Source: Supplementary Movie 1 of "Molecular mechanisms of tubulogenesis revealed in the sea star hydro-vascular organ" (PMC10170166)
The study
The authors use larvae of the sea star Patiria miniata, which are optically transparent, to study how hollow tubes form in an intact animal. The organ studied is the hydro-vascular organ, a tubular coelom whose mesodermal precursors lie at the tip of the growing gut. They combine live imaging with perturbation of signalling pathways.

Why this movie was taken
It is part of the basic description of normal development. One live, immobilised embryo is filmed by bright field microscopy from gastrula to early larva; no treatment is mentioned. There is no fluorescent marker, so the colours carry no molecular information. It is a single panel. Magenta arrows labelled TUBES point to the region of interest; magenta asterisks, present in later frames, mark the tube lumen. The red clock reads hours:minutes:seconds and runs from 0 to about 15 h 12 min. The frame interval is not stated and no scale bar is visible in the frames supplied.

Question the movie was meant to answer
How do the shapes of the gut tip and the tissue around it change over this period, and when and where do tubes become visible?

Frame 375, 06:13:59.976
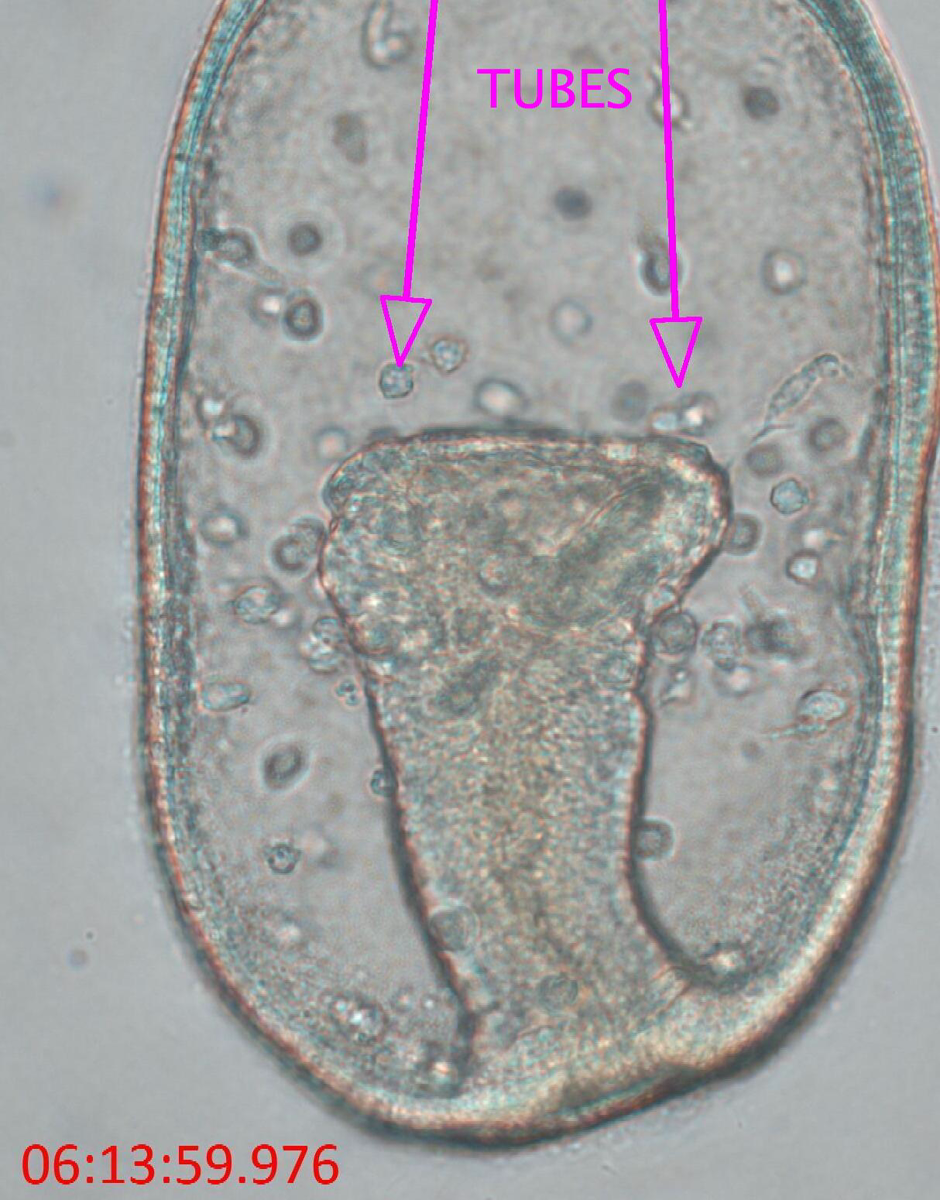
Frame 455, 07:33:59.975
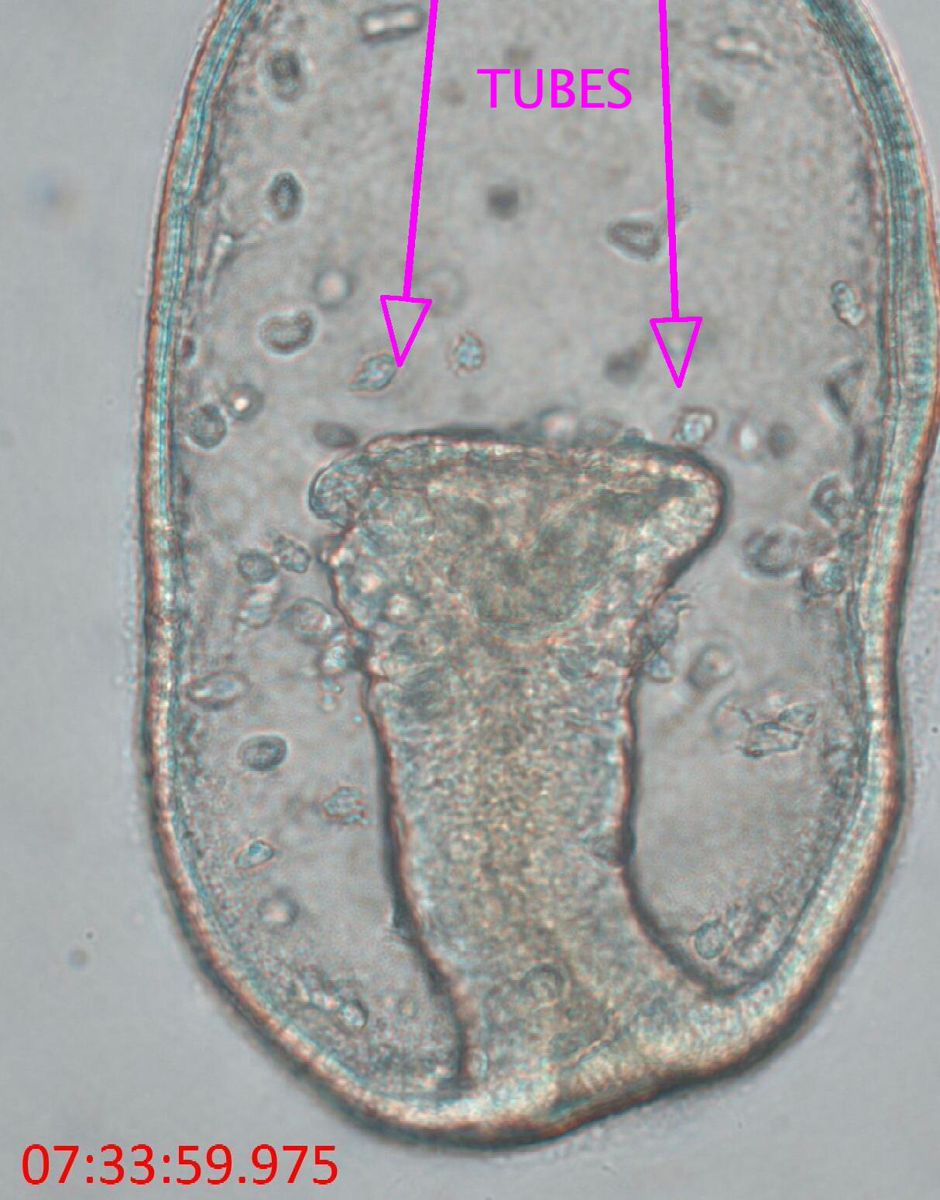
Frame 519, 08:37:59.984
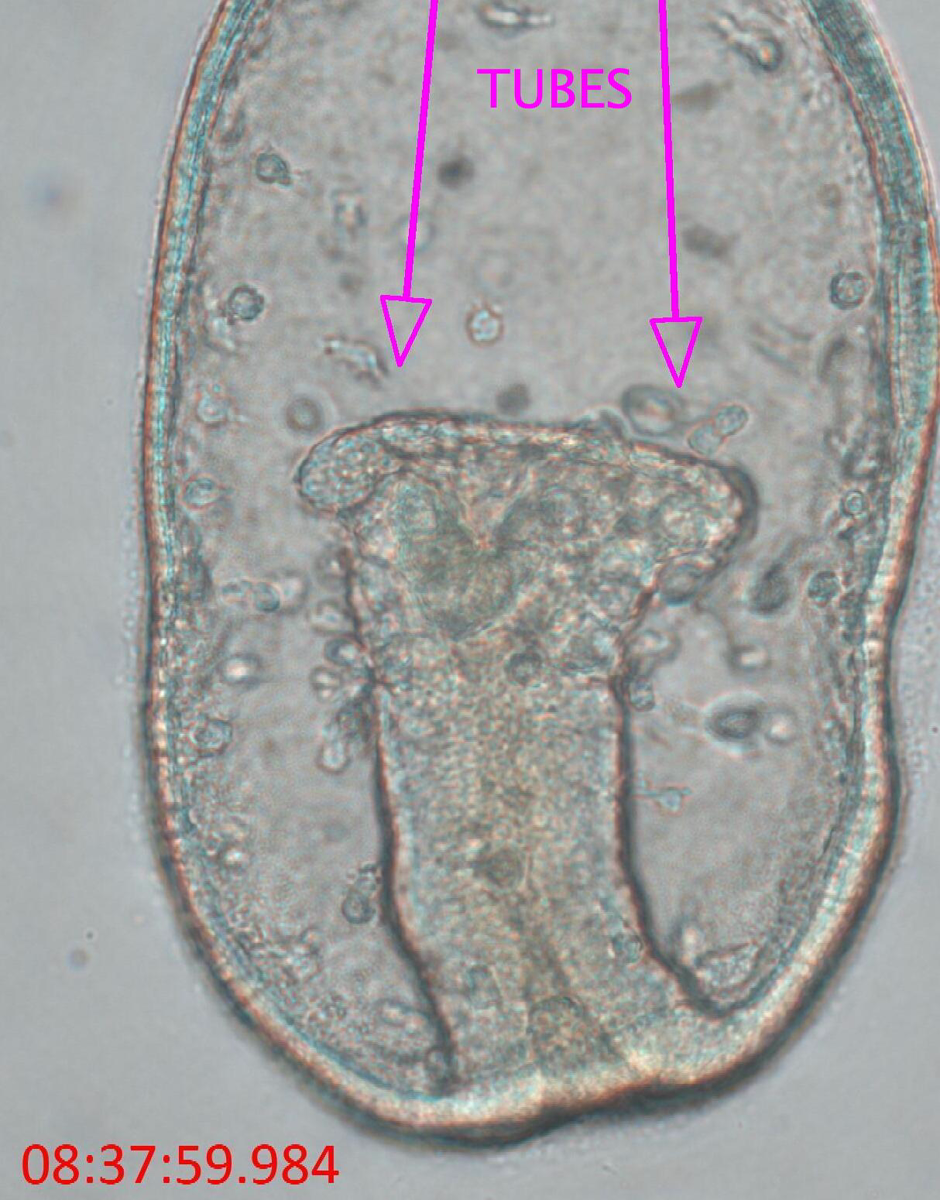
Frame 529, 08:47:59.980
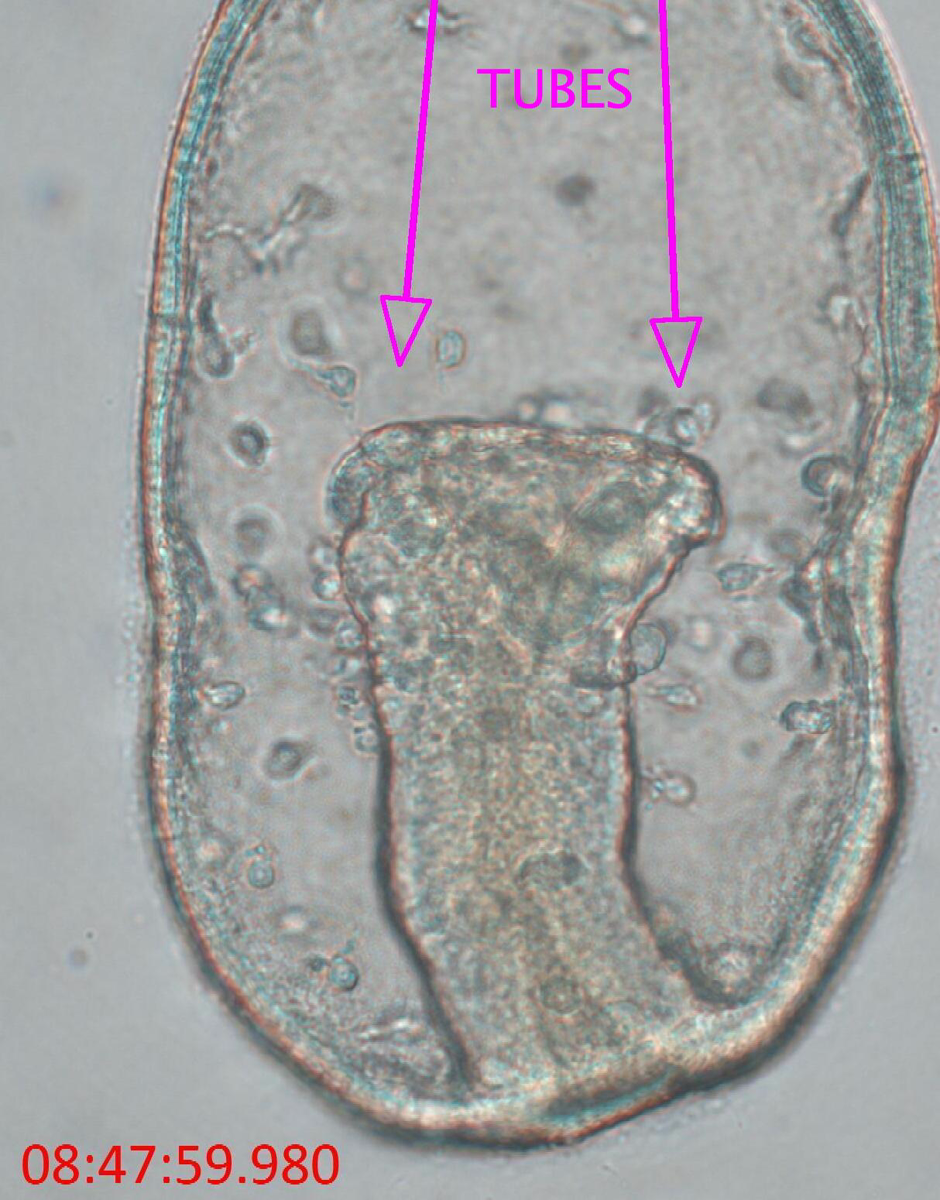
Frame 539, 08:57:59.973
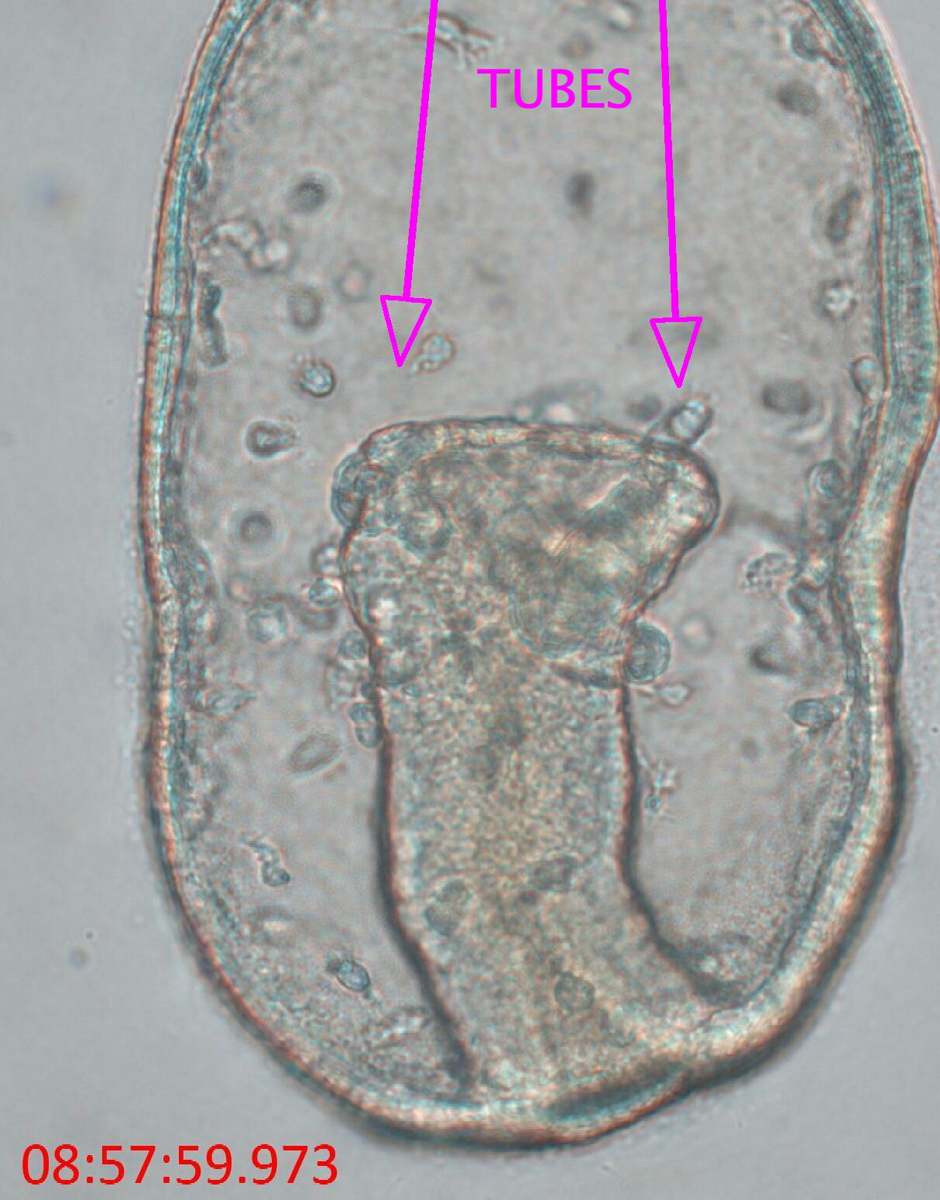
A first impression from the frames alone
The ectoderm develops a local inward dent for about five hours, then loses it from profile. The notes and summary treat the ectoderm as an unchanging wall. The frames show a smooth oval at the start. A shallow concavity appears on one side by about 05:38-06:04. It is clear at 07:22-07:34 and still visible as a small notch at 10:34-10:52. It is gone or nearly gone by 11:12-11:16. Known biology: bipinnaria-stage sea stars flatten the ventral (oral) ectoderm and form a mouth invagination that the foregut later meets. Inference: this may be the early oral face in profile, so ectodermal patterning would overlap in time with pouch shaping. It would be the only landmark in the movie that could identify the body axes. Alternatives are local compression from immobilisation or a transient wall buckle.

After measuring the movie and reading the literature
A temporary dent in a sea star embryo
In the one sea star embryo filmed, the outer wall on one side dents inward over several hours and then smooths out, probably on the belly side, but the movie cannot show whether this is normal development, rolling or a mounting effect.

This rests on one embryo. No test in the available material can separate development from mounting, so the cause is left open.

The wall on the side of the larger pouch bends inward and later recovers. The outer outline stands above noise from frame 311 to 665 and is deepest, 22.5 px or about 2.8% of body width, at frame 563. Both faces of the wall bend. The wall leaves the image in 317 of 457 frames in the measured rows, so exact onset and end are not secure; a stricter chord gives frames 411 to 625. The inner face, which is not cut off, looks smooth by eye at frames 1, 201 and 801. The first reader's description stands, except that the peak is near 9 h.

Does rolling explain the loss? The embryo rolls in bursts, and the dent's row flips with them. Between bursts the right wall falls in 4 of 4 segments after frame 541, but rises in only 4 of 7 before. Of the four falling segments, only frames 545-591 have the measuring chord clear of the image edge at both ends: 24.7 to 14.5 px. Slow rolling could still contribute, and the shallower dip on the left wall disappears mostly at rolls. So real flattening is likely in one interval, not shown for the whole decline.

Is this the belly side? Probably. The rear gut bends toward the dent, and bending of the anus marks the ventral side in this species before the mouth opens. This also means the dent is not the movie's only axis landmark. Larvae five days old have a deep one-sided concavity in lateral view. But the dent lies about 200 px behind the gut tip, the mouth in Movie 8 appears in front of the tubes, and the dent vanishes while the larval concavity stays. If oral, it is more likely the post-oral field than the mouth pit.

Against a developmental reading: both walls dip (12.4 px on the left), area falls about 2.6% and recovers, and the tilt of the rear outline relaxes while the dent is still deep. Time-lapse larvae were kept in agarose at 22 C after 16 C culture, though not stated for this movie. A mild buckle would fit.

None of five other movies shows this wall at this stage. The paper does not mention the dent in the text and figures examined. The nearest work gives the axis and mouth timing, not a dent. Filming ungelled siblings from the side until the mouth opens would decide.

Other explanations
1. Mounting or culture effect (gel-chamber pressure, buckle, mild fluid loss), about 33%. For: Methods give agarose and 22 C for time-lapse against 16 C culture (not stated for this bright-field movie); both walls dip (rank correlation 0.74); area falls about 2.6% and recovers. Against: right dent is about twice as deep, at one level, smooth in time, with no visible object.
2. Rolling of a lasting dent out of profile, about 17%. For: 13 or so frame-difference bursts shift depth by up to several px and its row between about 640 and 565; the last view is frontal; left-wall loss falls in roll frames (-7.6 px against +1.5 between them); slow rolling is not excluded, since internal correlation falls from 0.93 to 0.43 over frames 545-591. Against: right-wall loss is mostly between bursts (-17.2 against -1.3 px), though image-edge cut-off inflates this and only 1 of 4 falling segments is clean.
3. Tracing, focus or edge artefact, about 5%. Against: both faces of the wall bend visibly.

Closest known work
PMC9380389 (opened, passages): nearest. P. miniata; anus bending marks the ventral side at 50 hpf, mouth opens about 72 hpf. Same species and stage; no transient dent in the passages read. PMC8427176 (opened, passages): Asterias rubens early bipinnaria; oesophagus fuses with a pronounced oral depression and hindgut bends orally. Similar form; other species, later. PMC3002323 (opened, passages): P. miniata oral gene domains in gastrulae; ectoderm said to change shape very little during gastrulation. Left as new: only the dent's time course and reversal, in one embryo.

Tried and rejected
Convex-hull depth: unreliable where the wall is cut off. Gut-base offset as roll measure: correlates with depth (rank -0.64) but is altered by the dent and gut growth. Image correlation as pose test: cannot separate roll from remodelling. Inner-face tracing to avoid cut-off: usable at most checked frames, fails at 545 and 591. Earlier claim that most loss occurs outside rolls: narrowed to one clean segment after the cut-off check.

